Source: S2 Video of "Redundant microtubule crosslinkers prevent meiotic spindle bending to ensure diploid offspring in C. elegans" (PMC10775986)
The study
The authors film female meiotic divisions inside living, anaesthetised adult C. elegans and remove spindle proteins singly or together, to test what they do in anaphase, especially anaphase B, which they time from the moment the spindle is shortest.

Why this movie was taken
It is an example of a double depletion. The worm carries bmk-1(ok391), a deletion of the C-terminal half of the kinesin-5 motor BMK-1, and was fed spd-1 RNAi against SPD-1, the PRC1 homologue, a microtubule-bundling protein. S1 Video is the control; S3 Video has the same genotype and treatment. GFP::tubulin (green) marks microtubules; mCherry::H2B histone (red) marks chromosomes. Single panel, single focal plane, spinning disk confocal, focus adjusted by hand; the methods give 5 s between image pairs, so 128 frames would be about 10.6 min if none were dropped. No clock or scale bar is visible in the two frames seen; pixel size is 65 or 46 nm depending on the camera. The caption does not say whether this is meiosis I or II.

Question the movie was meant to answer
How do the spindle and chromosomes behave during anaphase B when both BMK-1 and SPD-1 are depleted?

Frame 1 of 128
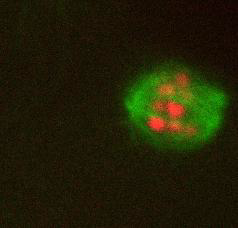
A fertilized *C. elegans* oocyte is being filmed as it divides on a female meiotic spindle, which has no centrosomes. Microtubules, marked by GFP::tubulin, gather into two poles around the chromosomes, marked by mCherry::H2B. In normal oocytes, the spindle shortens and rotates end-on to the cortex. The chromosomes start to separate, then anaphase B lengthens the spindle, with microtubules concentrated between the two sets, so that one set can go into a polar body.

SPD-1 bundles microtubules, and kinesin-5 motors such as BMK-1 can crosslink and slide them. Impairing both tests whether these links help drive elongation, restrain it or hold the spindle together under load.

The spindle is still before anaphase B, probably in metaphase or prometaphase. It is broad and bipolar, with tubulin densest toward two opposite ends and chromosomes between them, so bipolarity does not visibly require normal levels of both proteins. The chromosomes lie scattered rather than in one tight plate, and no two sets have parted. About eight histone bodies of unequal brightness are visible; some may be halves of bivalents, and others lie partly out of focus, so a single plane cannot settle meiosis I versus II or show misalignment. The cortex is unlabelled, so the spindle's orientation to it is unknown.

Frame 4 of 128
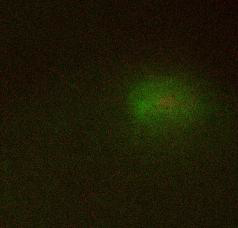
The spindle stays bipolar and has not begun anaphase B: over the next two time points, GFP::tubulin remains densest at both poles and the histone bodies keep their places between them. In the middle and lower part of the spindle, some bodies lie side by side along the pole-to-pole axis. These could be the two halves of bivalents facing opposite poles, which would favour meiosis I, or separate chromosomes overlapping in this thick spindle. One body nearer the far pole brightens without clear travel, probably because it enters the focal plane.

The poles may have drawn slightly closer, as expected before anaphase, but the change is small enough for tilt or focus to explain it.

Tubulin and histone then fade and blur together within one interval, nominally 5 s. Chromosomes cannot disperse that way, so this is almost certainly focus loss, not spindle collapse, and this time point reveals nothing about spindle length or chromosome separation.

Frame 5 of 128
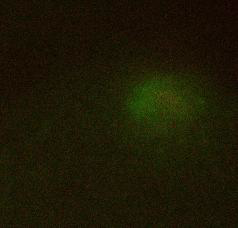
The spindle shows no identifiable change over this interval, nominally 5 s, because it is still out of focus. GFP::tubulin still forms one elongated mass with mCherry::H2B inside it, so the spindle has neither dispersed nor drifted away, which fits the earlier reading of focus loss rather than collapse. The histone signal is even more diffuse and individual chromosomes cannot be resolved. It shows no sign of splitting into two sets, but blur this strong could hide a small separation.

Tubulin grades smoothly across the mass and is up to about twice as strong toward one pole as toward the other. The two poles looked more comparable in focus, so the spindle is probably tilted, with one pole nearer the focal plane; a real loss of microtubules at one pole cannot be excluded but is unlikely this fast. The spindle's length cannot be judged here, so this time point says nothing about how losing BMK-1 and SPD-1 affects anaphase.

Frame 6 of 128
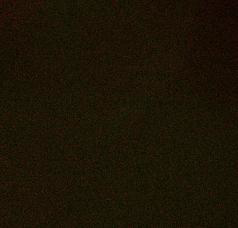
The spindle has left the focal plane altogether, so nothing can be read about its state over this interval, nominally 5 s. GFP::tubulin and mCherry::H2B are both lost, leaving only a faint, uneven background with no recognisable spindle or chromosomes. Microtubules can depolymerise quickly, but condensed chromosomes cannot disappear in seconds, so losing both signals together argues against spindle disassembly. It extends the defocus of the previous two time points.

The cause is probably a shift of the worm, or of the oocyte inside it, along the viewing axis, or a manual focus correction that went the wrong way; this frame cannot separate them. Movement of the spindle within the oocyte is possible but less likely to take it so far this fast. Shortening, rotation or the start of chromosome separation could pass unseen here, so the onset of anaphase cannot be timed from these frames.

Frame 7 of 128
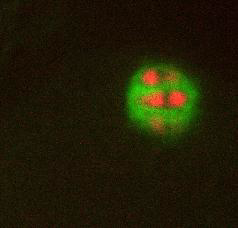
The spindle is intact and back in focus, which supports focus loss rather than collapse. It is also about a quarter shorter from pole to pole than when it was last in focus, so the shortening that precedes anaphase B is probably under way. GFP::tubulin forms a compact, nearly round body about as wide as it is long, still somewhat denser toward the two poles. Tilt or a different plane through the spindle could account for part of the loss of length.

The chromosomes look more ordered: histone bodies lie in about three rows, each with partners facing opposite poles across a narrow gap. This fits bivalents poised to separate or in early anaphase A, but no wide interchromosomal zone has opened, so anaphase B elongation is not visible. Tubulin is sparse in the gap between the middle pair. Unequal brightness within rows probably reflects depth.

I earlier took pairing to favour meiosis I, but sister chromatids in meiosis II also pair this way. Refocusing may have taken longer than the nominal 5 s, so the rate of change is unknown.

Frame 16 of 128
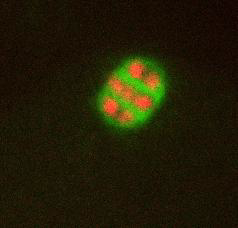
The spindle is still shortening and now appears to be rotating, the normal steps before anaphase B, so neither visibly depends on full BMK-1 and SPD-1 function. Its pole-to-pole extent, measured along the axis joining paired chromosomes, falls by about a sixth, leaving it wider than long; tilt may contribute.

The axis holds steady at first, then swings by roughly 30° over the last few time points while the spindle drifts sideways. In wild-type oocytes, dynein at the poles turns the spindle end-on to the cortex; that is probably happening here, but with the cortex unlabelled, movement of the oocyte or worm could contribute.

Partners in the outer rows keep their spacing, which weakens my early anaphase A reading. The middle row's three bodies probably include overlapping chromosome pairs at different depths. Microtubules run in dense lanes between rows and are sparse between partners, consistent with lateral bundles flanking chromosomes.

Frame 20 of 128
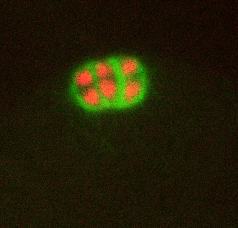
The spindle keeps rotating as a unit: its outline and chromosome rows swing together by roughly another 40–50° over four intervals, nominally 20 s, while it drifts sideways. The turn is steady, probably from pulling on a pole by dynein; movement of the oocyte remains possible. Pole-to-pole length falls by a further 5–7%, so shortening continues while the spindle turns and anaphase B elongation has not begun.

Chromosome separation may be starting. Partners in both outer rows move apart, but only by about a tenth, and the middle row widens about as much once it resolves into a pair. This could be the beginning of anaphase A, or tilted pairs turning flatter into the plane. The gap gives no clear sign yet of two separated sets.

The middle row now shows two bodies instead of three, supporting overlap at different depths. A dense microtubule bundle still spans the spindle between rows, so lateral bundling visibly persists despite impaired BMK-1 and SPD-1.

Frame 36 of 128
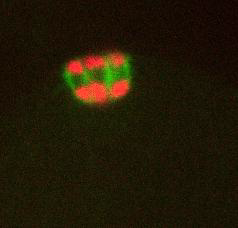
The chromosomes are now clearly in anaphase A: partners in all three rows move apart steadily over a nominal 80 s, by about a quarter to a third, forming two facing sets. This confirms the earlier hint of separation. The spindle's axis has largely stopped turning.

The spindle itself keeps shortening while the chromosomes part. Its whole length falls by about a sixth to a minimum near 145–165 s, a little under half its length at the start, so the chromosomes reach its ends within a shrinking spindle. GFP::tubulin disappears from the outer faces of both sets while bundles between the rows persist. Loss of microtubules at the poles probably accounts for much of the late shortening, as proposed for wild-type oocytes; bleaching alone would not remove tubulin so selectively.

With BMK-1 and SPD-1 impaired, chromosomes still separate and microtubules still bridge the sets. The sets now mark the spindle's ends, and over the last few time points the total length begins to rise slightly, which is probably the turn from the shortest spindle into anaphase B. Two neighbours in one set crowd together, perhaps as that end narrows.

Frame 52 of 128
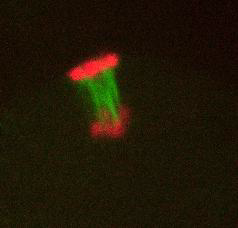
The spindle is in anaphase B: the two chromosome sets double their separation over a nominal 80 s, with the microtubules between them lengthening to match. Separation starts slowly, at about 3% of its starting distance per time point over the first 20 s, then accelerates to about 8–9% and holds that pace to the end. The inner set blurs at the end, so tilting may hide some late elongation. Anaphase B therefore does not require full BMK-1 and SPD-1 function; whether its rate is normal needs the control.

One set stays nearly in place while the other moves away. The cytoplasmic haze ends near the stationary set, so it is probably held at the cortex for polar body extrusion while the other enters the cytoplasm. With little tubulin outside either set, outward pushing by midzone microtubules is more likely than pulling at the poles; in wild-type oocytes, laser cutting showed that the midzone supplies the main force and the poles act as brakes (PMC5684144). Growth plus sliding by other motors could supply it here.

The bundles draw together, especially toward the inner set, but stay continuous, so remaining crosslinkers probably hold them. The outer chromosomes merge into a bar, and no chromatin visibly bridges the sets.

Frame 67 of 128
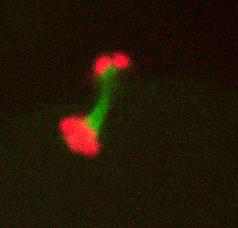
Anaphase B continues but more slowly: the distance between the chromosome sets grows by roughly 30% over a nominal 75 s, with little gain over the last 15 s. The inner set's earlier blur was focus, since it returns as a large, bright, crowded mass, though spindle tilt still limits the measurement.

The midzone bundles draw together into one narrow, slightly curved cable joining one side of the inner set. It stays continuous. In *C. elegans* embryonic mitosis, loss of SPD-1 lets the central spindle rupture under astral cortical pulling (PMC4557309); this spindle has no asters to load it, and other crosslinkers or motors may also hold it together.

The outer chromosomes curve from a bar into an arch, of which two bodies stay sharp, and now lie beyond the edge of the cytoplasmic haze while the cable crosses it. This suits polar body extrusion, with a contractile ring probably squeezing the cable, although neither membrane nor ring is labelled. Tubulin weakens toward the outer set just as focus shifts to the inner one, so tilt is the likelier cause than microtubule loss. The axis swings 35–40°, perhaps as the inner set is displaced in the cytoplasm.

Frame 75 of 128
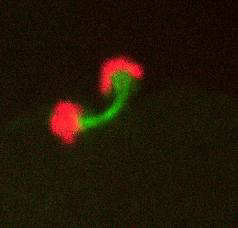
The late-anaphase spindle bends while its microtubule bundle stays whole, and elongation no longer translates into wider chromosome separation. Over a nominal 40 s, the inner chromosomes swing sideways toward the edge of the cytoplasmic haze and the cable curves progressively, by the end nearly through a right angle. The straight-line distance between the sets holds steady for most of the interval and drops by roughly a tenth only at the last time point, when the cable and the rest of the outer arch come back into focus. The cable's path along the curve is no shorter, perhaps slightly longer.

This fits a bundle that keeps its length, or is still pushing, and bends because its ends are confined, with the outer one in the forming polar body. Cytoplasmic flow or contraction pushing the inner set could also bend it, and part of the final drop in distance is probably the change of plane.

The cable fades mid-interval, then returns bright, so that was focus loss. Tubulin now fills the hollow of the arched outer set, so the cable still ends on those chromosomes. Even under bending, the bundle holds without full BMK-1 and SPD-1 function.

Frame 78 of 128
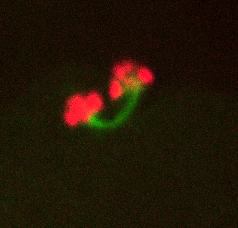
The bent spindle keeps folding, so the chromosome sets come closer together although the microtubule bundle between them does not visibly shorten. Over a nominal 15 s the straight-line distance falls by roughly a fifth, fastest at the end, while the cable's traced length is about unchanged and its curve deepens into a U. Bundle disassembly or sliding back should shorten the cable, so this is bending rather than a reversal of anaphase B.

The inner set moves toward the outer one and appears to turn, leaving the cable attached on its far side. Compression between confined ends, or cytoplasm pushing the inner set, probably folds the bundle; the movie does not distinguish these.

The outer arch now resolves into three bodies, with faint histone signal in its hollow where tubulin was. Tilt or focus probably reveals chromosomes arranged around the bundle's end. The cable dims toward that end, probably for the same reason, though some microtubule loss is possible. It remains continuous, and a dark gap still separates the two sets.

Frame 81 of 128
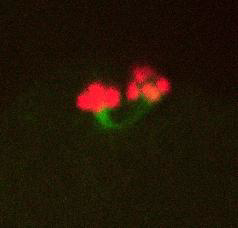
The spindle folds further, but the inward collapse of its chromosome sets is slowing: over a nominal 15 s their straight-line distance falls by about a tenth, nearly all in the first interval. The inner set keeps turning, so the microtubule bundle now leaves from its underside in a sharp bend, and the line joining the sets swings by about 20°. Both sets also drift together, probably with the oocyte or its cytoplasm.

The bundle stays traceable from set to set with roughly the same curved length, again supporting bending over sliding back. GFP::tubulin dims progressively in the outer arm while staying bright beside the inner set. Uniform bleaching would not do this; the arm is probably tilting out of the plane, although early microtubule loss there cannot be excluded.

A fourth histone body strengthens where the bundle meets the outer set as another fades, supporting chromosomes grouped around the bundle's end. No chromatin visibly bridges the sets.

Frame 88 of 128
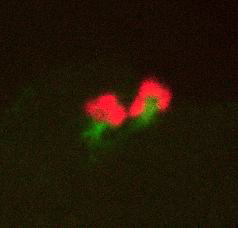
The folded spindle keeps its microtubules at both chromosome sets, but its middle can no longer be followed with confidence. Over a nominal 35 s, the sets close by about another tenth, mostly in the first half, until their facing edges nearly touch. That contact is probably a result of folding, and blur prevents calling it a chromatin bridge.

The inner set turns further, and its bundle stub swings from pointing partly toward the outer set to pointing away, with a frayed end. GFP::tubulin returns strongly in the hollow of the outer set, which again forms an arch. The outer arm's earlier dimming was therefore mostly tilt or focus, not lasting microtubule loss.

Between these ends, faint strands remain traceable until late, then almost vanish. The bundle may be looping out of the plane, or its middle may be thinning or separating as anaphase ends; this plane cannot distinguish these. A break would weaken my earlier claim that the bundle holds under bending, but it is not shown here.

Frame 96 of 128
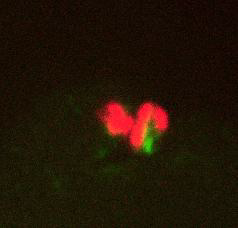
The microtubule bundle was still continuous at the start of this interval. As focus shifts, one faint U-shaped strand runs from the outer chromosomes to beneath the inner set, so the gap I left open last time was mostly looping out of the plane, not a break.

Over the following time points the inner arm may be starting to disassemble. It narrows, then thins between a bright base at the chromosomes and a faint distal spot, and is nearly gone by the end. The focal plane also changes, with the outer set vanishing and returning, so defocus could explain much of this. GFP::tubulin remains bright only in a short segment at the outer set, and the middle is again untraceable.

The projected distance between the sets falls by roughly a third over a nominal 40 s, nearly all late, until they abut. Their differing focus shows they lie partly at different depths, so tilt contributes. This probably continues the folding; their contact does not establish that they have rejoined.

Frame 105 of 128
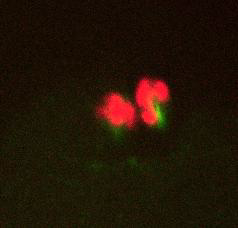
The folded spindle has largely stopped bringing its chromosome sets together, and its microtubules now appear mainly as stubs at each set. Over a nominal 45 s the sets alternate between touching and showing a thin dark gap as focus changes. The gap is clear at the end, which supports apposition or overlap rather than rejoining. Their projected spacing ends slightly larger, but mostly because the outer set shifts relative to the inner one late on, swinging the line between them by about 25–30°. Tilt or movement of the embryo could do this, so it is not evidence of renewed anaphase B.

GFP::tubulin persists beside the outer chromosomes and narrows to a thin streak at the end. A faint inner stub reappears, so its earlier near-loss was partly defocus, but it remains much weaker than before. No strand can be followed between the stubs, so the midzone is probably disassembling, though an out-of-plane loop remains possible. Faint tubulin strands deeper in the haze come and go; they are probably cytoplasmic microtubules.

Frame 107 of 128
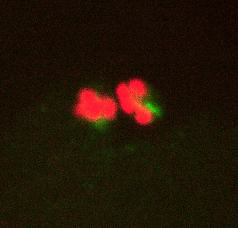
The outer chromosomes and their microtubule stub turn together by roughly 40° over a nominal 10 s, so the remaining bundle is still attached to that set. The stub swings from lying along the arch to projecting away from the inner set. The inner chromosomes also appear to turn, by perhaps 20–25° in the same sense, but their fainter stub still points into the cytoplasm. The distance between the centres of the sets grows by about 15%, and the narrow gap between them persists, so they are not rejoining; with no visible bundle to push, turning or drift is the likelier cause. Both sets drift sideways together, probably with the embryo or its cytoplasm, and out-of-plane tilt may contribute to the turning.

The outer set now faces the inner set with its tubulin-poor side and carries its stub on the opposite side. Sliding back along a straight midzone would leave the tubulin-bearing faces opposed, so this strengthens the case for folding over reversal of anaphase B. No strand can be followed between the stubs, leaving midzone disassembly probable but unproven.

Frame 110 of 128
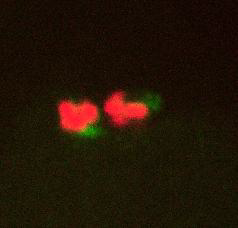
The two chromosome sets keep turning in the same sense, the outer by roughly 30–40° and the inner by about 25° over a nominal 15 s, while the line between them hardly rotates. They are therefore not turning as one rigid spindle, which suggests the midzone no longer holds them stiffly in register, though cytoplasmic flow or out-of-plane tilt could produce the same pattern. Their spacing grows by about 15–20% and the dark gap widens, which again argues against rejoining. Without a visible bundle spanning that gap, this is more likely drift or tilt than renewed anaphase B.

GFP::tubulin changes in opposite directions: the inner stub brightens steadily, while the outer stub spreads and fades as its chromosomes blur. Defocus of the outer set probably explains much of that loss, although disassembly may contribute. The inner stub's recovery weakens my earlier suggestion that this arm was disassembling; microtubules clearly remain there. No strand connects the stubs in this plane, so the midzone's fate remains unresolved.

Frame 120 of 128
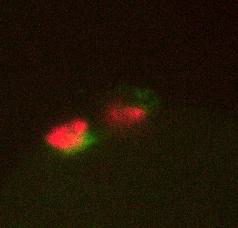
The chromosome sets move apart again, but this looks like the inner set shifting and turning rather than anaphase B restarting. Over a nominal 50 s their spacing grows by about a fifth, mostly in the first half; the slight gain at the end is unreliable because the outer chromosomes blur. The inner set moves away while the outer barely shifts, and the dark gap widens with no chromatin bridge, so the sets remain separate after folding.

The inner set turns by roughly 40°, carrying its GFP::tubulin stub from pointing into the cytoplasm to pointing near the outer set. No strand spans the gap to push, so cytoplasmic flow, embryo movement or tilt is more likely, with the midzone probably no longer a stiff link.

Microtubules persist at the inner set as a short, tapering tuft. At the outer set they spread into a faint mesh, perhaps disassembling as the polar body forms. Its histone fades late from defocus, so tubulin loss there cannot be measured.

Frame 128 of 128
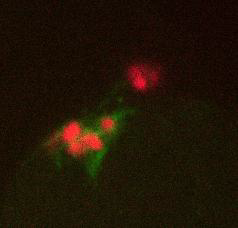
The inner chromosomes are probably beginning to assemble a meiosis II spindle. Over a nominal 40 s, their crowded mass resolves into at least four compact histone bodies, and GFP::tubulin changes from a one-sided tuft into a mesh around and between them, drawing into several tapered points. The bodies stay condensed rather than forming a pronucleus, which makes meiosis I more likely for the division just filmed, an identity I had left open. The control movie from the same study ends the same way, with the inner chromosomes spreading into separate bodies within a tubulin mesh. Focus changes help reveal individual chromosomes but hardly explain microtubules appearing on new sides.

The outer chromosomes move away abruptly early on, widening the spacing by more than half at its peak, then lose part of that and end about a third farther apart. With no bundle pushing and focus changing at the same moment, this is probably polar body movement, tilt or a time gap, not anaphase B. Little tubulin remains with them. Faint specks between the sets may be midzone remnants.

With BMK-1 and SPD-1 impaired, anaphase B thus proceeded and the sets ended apart.

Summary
A *C. elegans* oocyte divides on an acentrosomal spindle; times are nominal, at 5 s per frame. The spindle shortens throughout the first 155 s, to a little under half its starting length, and from about 60 to 105 s it rotates, probably pulled by dynein. Chromosome pairs lie between dense lateral microtubule bundles and separate in anaphase A from about 80 s, while the spindle is still shortening and tubulin disappears outside both sets. The spindle is shortest at about 145–165 s, and anaphase B follows: the distance between the sets doubles by about 245 s and reaches nearly three times its value at the shortest spindle by 315 s, where it levels off. With little tubulin beyond the chromosomes, midzone pushing is more likely than pulling at the poles, as shown in wild-type oocytes (PMC5684144).

The bundles merge into one cable, which bends (370 s) and folds, so the sets abut by 475 s although the cable stays continuous for much of the folding. The sets later move apart without a visible link. By 635 s, microtubules surround the still-condensed inner chromosomes, probably beginning meiosis II, while the outer set probably lies in a polar body.

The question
Anaphase B still occurs, and it is not slow: between frames 36 and 52 the separation doubles as the midzone elongates, and it grows by a further 30% by frame 67. From the shortest spindle, doubling takes about 17 frames here and about 33 in the control (S1), and both reach close to three times their starting separation, so if the frame intervals match, this spindle elongates faster for its size. What differs most is the midzone. In S1 it stays a broad, nearly straight block that narrows at its middle and parts; here it becomes a thin cable that bends through nearly a right angle by frame 75 and then folds into a U. In S3, the same genotype and treatment, the midzone splays into a few separate strands instead of one cable. Together these suggest that BMK-1 and SPD-1 are needed less for elongation than for a stiff, coherent midzone.

The late approach of the sets is not specific to the depletion: they also come closer again in S1 after the midzone parts, and in S3. One movie per condition cannot settle rates or penetrance, and single depletions are needed to assign roles. Residual SPD-1 or activity of truncated BMK-1 is possible. Tilt and manual focusing limit the distances, and focus loss in frames 4–6 makes the early shortening rate uncertain.

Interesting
1. The midzone cable folds while its traced length holds (frames 67–80). It may buckle under confinement, or lack stiffness without these crosslinkers. Bending is certain and the control shows no such fold, but the cause of the load is unknown. Three-dimensional imaging of controls and single depletions, with a membrane marker, would test penetrance and confinement; laser cutting would test whether the bundle carries compression.

2. Elongation is at least as fast as in the control. Kinesin-5 has been reported to act as a brake on elongation in *C. elegans* mitosis (PMC4557309), so losing a brake is a possible explanation; a narrower midzone with fewer microtubules to slide is another. This is a guess from one spindle each. Timing many spindles from their shortest point, with each protein removed alone, would test it.

3. Microtubules reappear around the inner chromosomes in several tapered points (frame 128). The control also ends with a tubulin mesh around separate inner chromosomes, so meiosis II spindle assembly passing through a multipolar stage is likely; whether it reuses old midzone tubulin is unknown. Longer imaging with a pole marker would test assembly; photoconverting midzone tubulin would test reuse. The arch of outer chromosomes (frames 75, 96) also appears in the control, so it is probably normal for an extruded set and not an effect of the depletion.

